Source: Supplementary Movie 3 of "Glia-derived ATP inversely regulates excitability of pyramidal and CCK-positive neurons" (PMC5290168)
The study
The authors put the light-gated, calcium-permeable channel ChR2 (fused to mCherry) into astrocytes of the hippocampal CA1 area, using a virus in hGFAP-Cre mice. They stimulate these astrocytes with blue light in acute brain slices, and test what this does to astrocyte calcium and to the firing of nearby neurons.

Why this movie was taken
It belongs to the calcium imaging set, with separate movies for ChR2 slices without BAPTA and for EGFP control slices. Here the slice expresses ChR2-mCherry, and astrocytes were also loaded through a patch pipette with BAPTA, which binds calcium inside cells, together with the dye Alexa-647. The grey signal is a bulk-loaded calcium dye (Fluo-4 according to the matching figure; brighter when calcium rises). Confocal, single panel, 0.9 images per second, played 32 times faster than real. Printed labels mark the phase, such as "Base" and "After stimuli". The stimulation protocol is 473 nm light, 0.5 s on and 0.5 s off, for 2 min; the light itself can add noise to the images. No scale bar or clock is visible.

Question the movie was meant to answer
In BAPTA-loaded slices, does the astrocyte calcium signal change with light stimulation or not, and if so when and where?

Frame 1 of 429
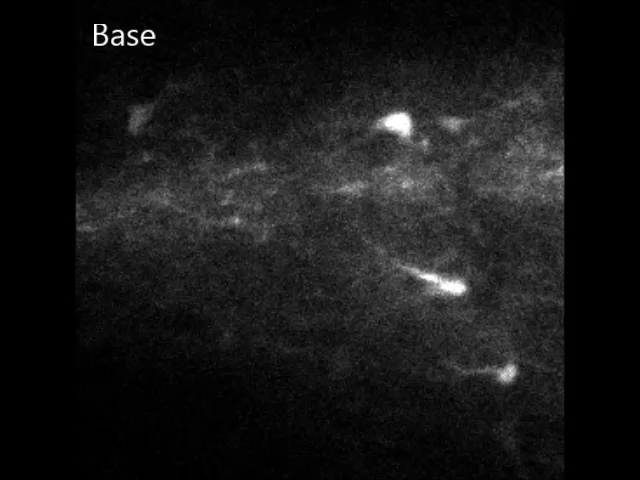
The astrocytes of hippocampal CA1 form a network joined by gap junctions, and their fine processes wrap synapses and vessels. They do not fire action potentials, but carry much of their signalling in cytosolic calcium, which comes from internal stores or through membrane channels and is then pumped back out over seconds. Here the astrocytes carry ChR2, so blue light should open a cation path that admits some calcium and also depolarizes the membrane; store release could amplify that entry. BAPTA opposes this by binding calcium as it arrives. It was loaded through one pipette, but is small enough to spread through gap junctions into coupled neighbours, so the test is whether the buffer holds calcium down across the network during light.

The slice is now at rest, before stimulation. A few cell bodies stand out in Fluo-4 on both sides of a band of faint, streaky signal that is probably mixed processes: the brightest soma and its dim neighbour on one side, and two cells with a single tapering process on the other. Their brightness cannot be read as high calcium, because dye uptake differs between cells and one frame gives no change over time. Nor are they certainly astrocytes: neither mCherry nor Alexa-647 is shown, so which cells hold ChR2 or BAPTA is unknown.

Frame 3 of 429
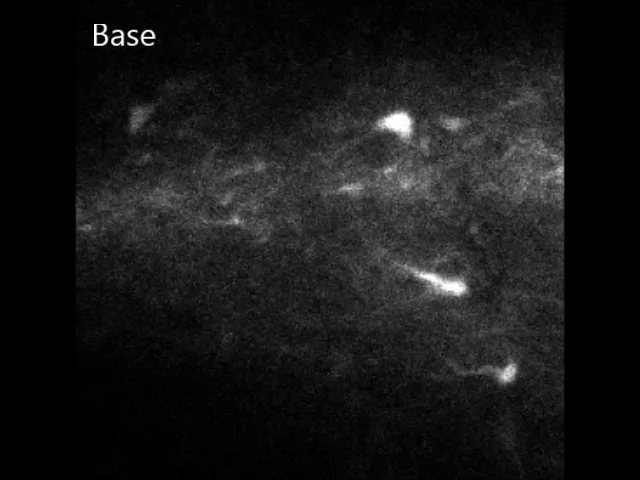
The slice stays at rest: over this step of about 1 s, no cell body shows a convincing calcium rise or fall. The brightest soma, its dim neighbour and the two cells with a single process keep the Fluo-4 signal within 1–3%, so calcium entry and removal are probably close to balanced in them.

A faint small spot appears between the streaky band and the upper of the two cells with a process, and some thin processes look slightly different. Astrocyte processes are known to produce small local calcium events at rest, but a single appearance this weak could equally be noise or a small focus shift, so I do not count it as an event. This steadiness says nothing yet about BAPTA, since resting astrocytes are often quiet for seconds. The brightest soma is partly saturated, so a modest rise there could be hidden.

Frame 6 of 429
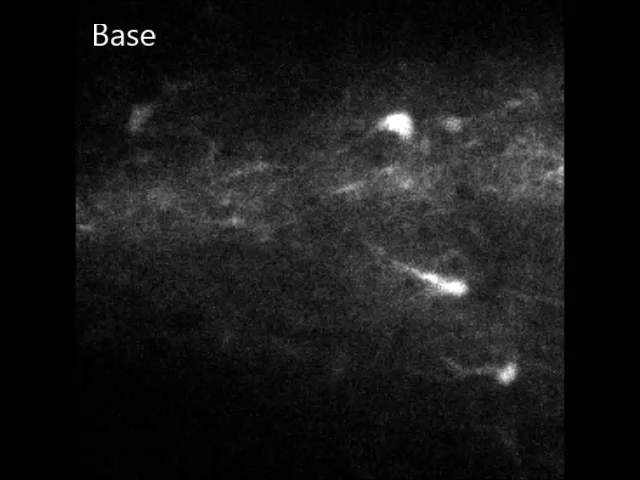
The slice remains at rest, and over roughly another 3 s no soma shows a calcium rise that stands out from the flicker between images. The small spot above the upper single-process cell falls back to its usual level, so it did not grow or spread as a calcium wave would. A brief microdomain event is possible, but noise or a focus change explains it as well.

The processes of the two single-process cells now look different: the upper cell's process can be followed farther from its soma, and the lower cell's process shows a clearer bend near its far end. Calcium rising along these processes could do this, but two separate cells change in the same image while their somata stay steady, so a brief change of focal plane is more likely. This gives the baseline a practical limit: a light response in thin processes would have to exceed these changes and last longer to be convincing.

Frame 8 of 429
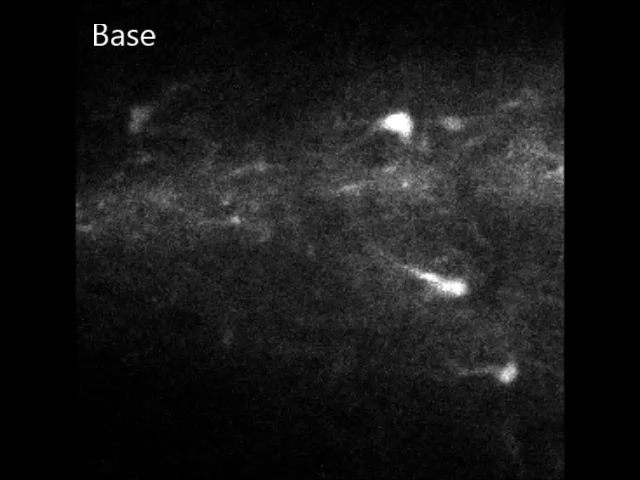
The slice is still at rest, and no soma shows a calcium transient over roughly another 2 s. The brightest soma, its dim neighbour and the two single-process cells hold their Fluo-4 signal within the flicker between images. This fits calcium entry and removal staying near balance, but it cannot show whether BAPTA is contributing.

The thin processes of the two single-process cells now dim together: the bend near the end of the lower cell's process is almost lost and the far part of the upper cell's process fades, after both had looked clearer about 2 s earlier. The extension from the brightest soma and the spots in the streaky band below it do not follow them. Calcium could in principle rise and fall together in two cells, but a calcium signal would more likely reach the somata or travel from one cell to the other. A shared change within one image, with steady somata, strengthens the reading of a small focus shift plus noise.

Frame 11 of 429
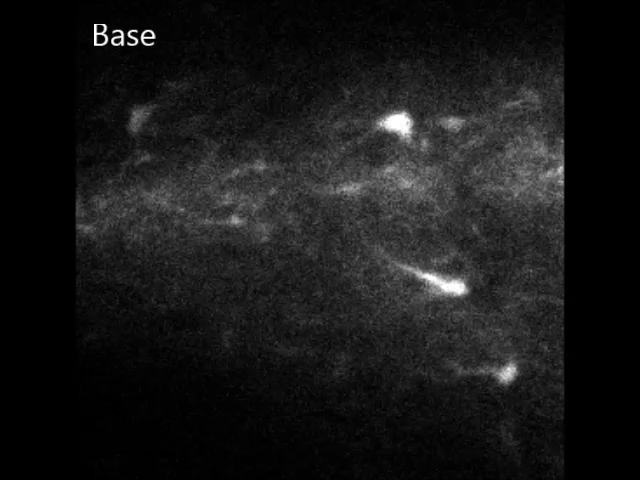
The slice stays at rest, and again no soma shows a calcium transient over about 3 s. The brightest soma, its dim neighbour and the two single-process cells keep their Fluo-4 signal, so the baseline now covers roughly 10 s without a cell-wide rise or a spreading wave.

The processes of the two single-process cells are back near their usual brightness after fading in the previous images. Clearance of calcium from a microdomain usually runs one way over seconds, whereas these processes brightened, dimmed and recovered within about 5 s while the somata stayed steady, so image noise and small focus changes remain the likelier cause. A very faint spot is again visible between the band and the upper cell, where one came and went before. It probably marks a thin structure near the detection limit, though a site of repeated local calcium release is possible.

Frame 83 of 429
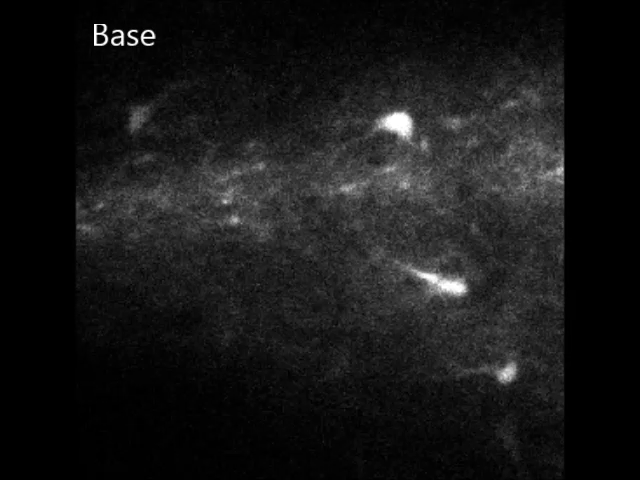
The slice is still unstimulated, now about 84 s into the baseline, but one part of it has become active. In the left part of the streaky band, two neighbouring spots and a short process brighten by about 35% between roughly 35 and 75 s, with the steepest part within a few seconds near 65 s. The rise stays local and nearly all surrounding tissue is unchanged, so a slow calcium rise in a few processes is at least as likely as a focus shift. Because no light has been given, it would be spontaneous, in processes that BAPTA either did not reach or did not hold down.

No calcium wave crosses the field, and the two single-process cells keep their somatic Fluo-4 signal within about 2%. The brightest soma slowly looks fuller, while its dim neighbour loses about a fifth of its signal. Such slow opposite changes fit a gradual focus drift, although falling resting calcium in the dim cell cannot be excluded. Any light response must therefore stand out from local activity and drift that already occur at rest.

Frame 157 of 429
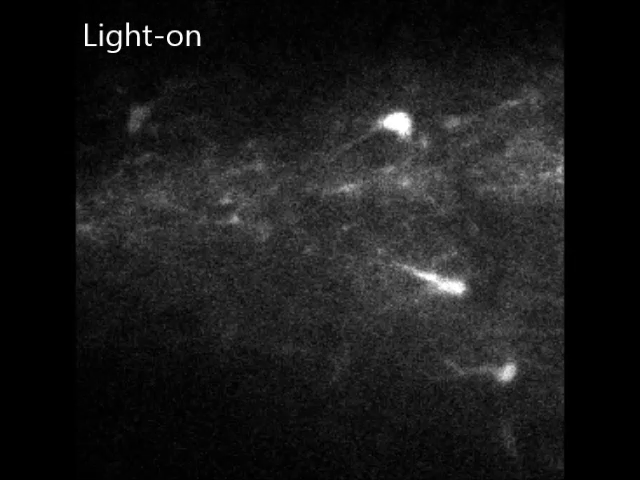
Blue light has now been on for nearly 40 s, yet the astrocyte network shows no general calcium rise. The two single-process cells keep their somatic Fluo-4 signal within a few percent of baseline, and no wave crosses the band. In other hippocampal slices, ChR2-bearing astrocytes reached their somatic calcium peak about 6 s after light onset and held it during the light (PMC5595839), so a comparable response had ample time to appear. BAPTA capturing the entering calcium would explain its absence, but so would cells without ChR2; partial saturation of the brightest soma could hide a rise.

One small site does respond in time: between the band and the upper single-process cell, a short process brightens by about 30% from roughly 30 s into the light and is still bright. It stays confined to that piece, so a local calcium event is likely, but the same site had a weaker rise at rest and its delay is long for direct entry through ChR2. Meanwhile the two spots active in the band during baseline have faded to near their starting level. The broad, sharp-edged strips that brighten the haze are stray stimulation light.

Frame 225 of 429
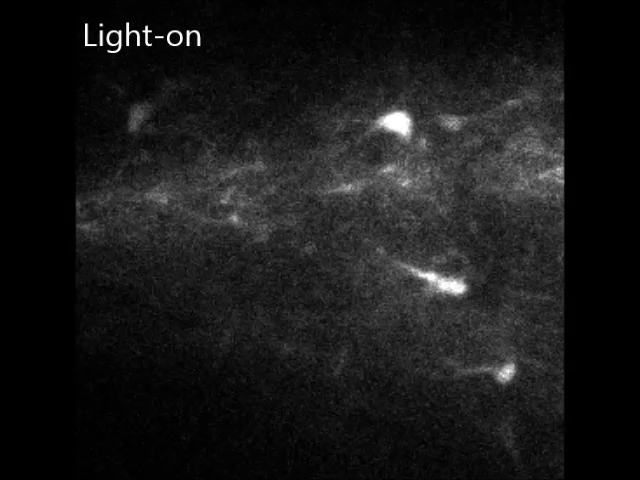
After about 110 s of light, the astrocyte network still shows no calcium wave and no rise shared across cells. The two single-process cells hold their somatic Fluo-4 signal within a few percent, and the small process that brightened earlier between the band and the upper cell has faded most of the way back over about a minute, although the light stayed on.

Two somata do change. About 65–75 s into the light the dim neighbour of the brightest soma brightens by about 25%, and a triangular body with a process becomes about 15% brighter at the far left of the band. Both then stay bright. Calcium rising slowly past an incomplete buffer could do this. However, the dim cell only regains the signal it had at the start of the recording, the triangular body appears as a sharper outline out of haze, and both shift at nearly the same time though they lie far apart, so a change in the imaged depth is as likely. The delay is also more than ten times the usual latency of a ChR2 response. The overall flatness fits BAPTA binding the incoming calcium, though weak ChR2 expression would look the same.

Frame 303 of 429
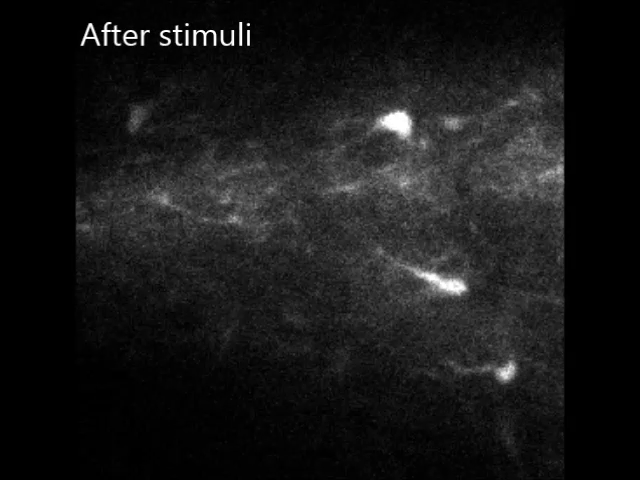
The light has been off for about 70 s, and no new calcium wave or cell-wide rise has followed it. ChR2 closes within tens of milliseconds, so any continuing rise would have to come from slow clearance or internal stores. In unbuffered astrocytes of other slices, light-driven calcium decayed with a time constant of about 18 s (PMC5595839), so a response of that kind would mostly be gone by now. The upper single-process soma keeps its signal within about 2%, and the lower one gains only about 5%, which returns it to its early baseline.

The two structures that brightened late in the light do not fall back together: the dim neighbour of the brightest soma settles slightly lower, while the triangular body at the far left of the band stays bright and its process is easier to trace. Persistence without a clear decay is unlike a light-driven transient and fits a lasting change of imaged depth, although raised resting calcium is possible. The sharp-edged strips in the haze ended with the stimulation, which confirms them as stray light. The largely flat course fits BAPTA buffering, but only unbuffered slices can show that a response was removed.

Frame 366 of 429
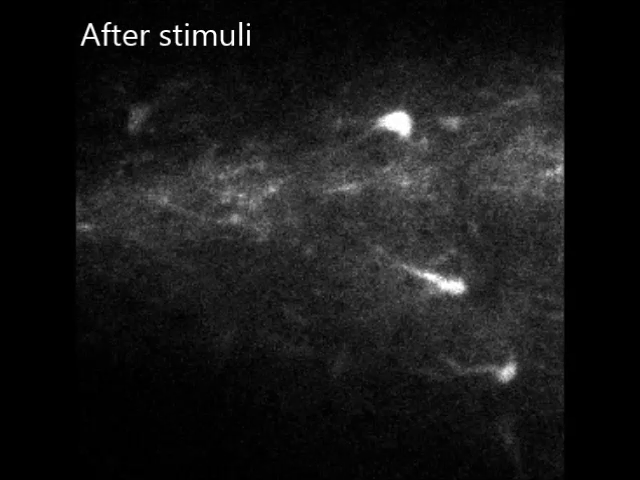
A group of processes in the streaky band has now become active, more than 2 min after the last pulse. Between the band's left end and the brightest soma, a branched patch rises steeply at about 110–120 s after the light and peaks within the next 20 s. Its strand nearest the brightest soma brightens by about 26% and the whole patch by about 15%. The left part of the patch peaks several seconds before that strand, but both reach half height together, so a spreading wave is not established.

This looks like a slow calcium event in the branches of one cell or a few neighbouring processes: it is local, starts abruptly against a slow drift and leaves most of the field unchanged. It overlaps the place where two spots brightened at rest, so spontaneous store release in processes that BAPTA did not fully control is a reasonable guess. The long delay makes direct entry through ChR2 unlikely. The two single-process somata stay within about 1%. A process at the right edge of the field also brightens but more gradually, which fits focus drift better. BAPTA's contribution still needs the unbuffered comparison.

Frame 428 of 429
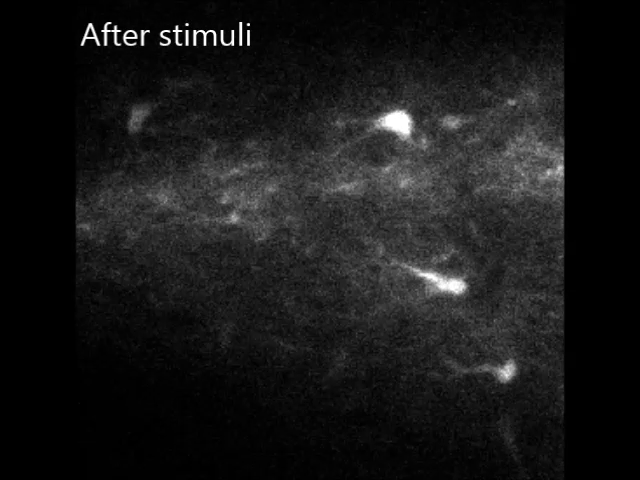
The late event in the streaky band is dying away as the recording ends, about 200 s after the last pulse. The branched patch loses half of its added Fluo-4 signal within about 25–30 s of its peak and then fades more slowly, leaving its brightest strand about 8% above its level before the event. A rise followed by this slow decay is what calcium being pumped out of processes and back into stores would give, and it is harder to explain by a one-way focus drift. It spreads to no soma.

The two single-process somata stay within about 4% of their level a minute ago, so neither late store release nor a loss of calcium balance is apparent in them. The extension of the brightest soma toward the band becomes easier to follow again, probably from small focus changes.

Across baseline, light and recovery, only small local events and slow drifts appear, and none is shared across the network or locked to the light. That fits BAPTA buffering, but partial saturation, stray light and unknown ChR2 and BAPTA distribution limit the claim; the unbuffered slices must show what BAPTA removed.

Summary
Hippocampal astrocytes signal through cytosolic calcium. Blue light should open ChR2, admit calcium and perhaps trigger store release, while BAPTA binds the calcium and can spread through gap junctions. About 28 movie frames are repeats, so the recording holds 400 images, or 7.4 min: baseline to frame 118 (0–2.0 min), light in frames 119–233 (2.0–4.0 min), then recovery.

The tissue is quiet but not silent. At rest, two spots in the left part of the band brightened by about 35% (peak near frame 75) and faded over the next minute. During light, a short process near the upper single-process cell brightened by about 30% from about 30 s in (frames 148–160) and faded over about a minute while the light continued. About 70 s into light, the dim soma gained 25% and a body at the band's left end 15%, at nearly the same time and without decaying promptly; drift in imaged depth may explain these. About 115 s after light, a branched patch in the band rose by 15% (26% in its main strand) and then slowly decayed. Strips recurring every 9–10 images are the beat of 1 Hz light with 0.9 Hz imaging, so they are stray light.

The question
In this BAPTA-loaded slice, no network-wide calcium rise or wave follows the light. The two single-process somata stay within a few percent. The small changes during light differ in timing and start 30–70 s in, whereas unbuffered ChR2 astrocytes elsewhere peaked about 6 s after onset (PMC5595839).

The companion movies support damping. By one measure, seven regions of the unbuffered ChR2 slice varied by more than 50% in baseline, five during light and eight after it; here there were none in any phase. The unbuffered slice was thus active before light, so BAPTA may suppress ongoing signals as well. But the EGFP slice had at most one such region per phase, so slice differences could contribute. The answer stays partial: stray light could hide small responses, the brightest soma is partly saturated, and cell identity is unconfirmed.

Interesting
The baseline and late events partly overlap in the same patch of band. That suggests spontaneous release in processes BAPTA did not control, rather than a late effect of light. I am fairly confident both signals changed locally, moderately that calcium caused it. A calcium-insensitive dye imaged beside Fluo-4, with and without light and with stores emptied, would test this.

The two bright cells with one tapering process lack the bushy outline of typical protoplasmic astrocytes. Fluo-4 loads glia preferentially (PMC11727817), but they might still be interneurons, vascular cells or partly filled astrocytes, so their steadiness may say little about ChR2. Confidence is low; mCherry, Alexa-647 and SR101 in the same field would decide.

The dye-poor oval beneath the brightest soma (frames 83 and 428) may be an unloaded neuronal cell body. This is a guess from shape; a neuronal stain such as NeuN would test it.

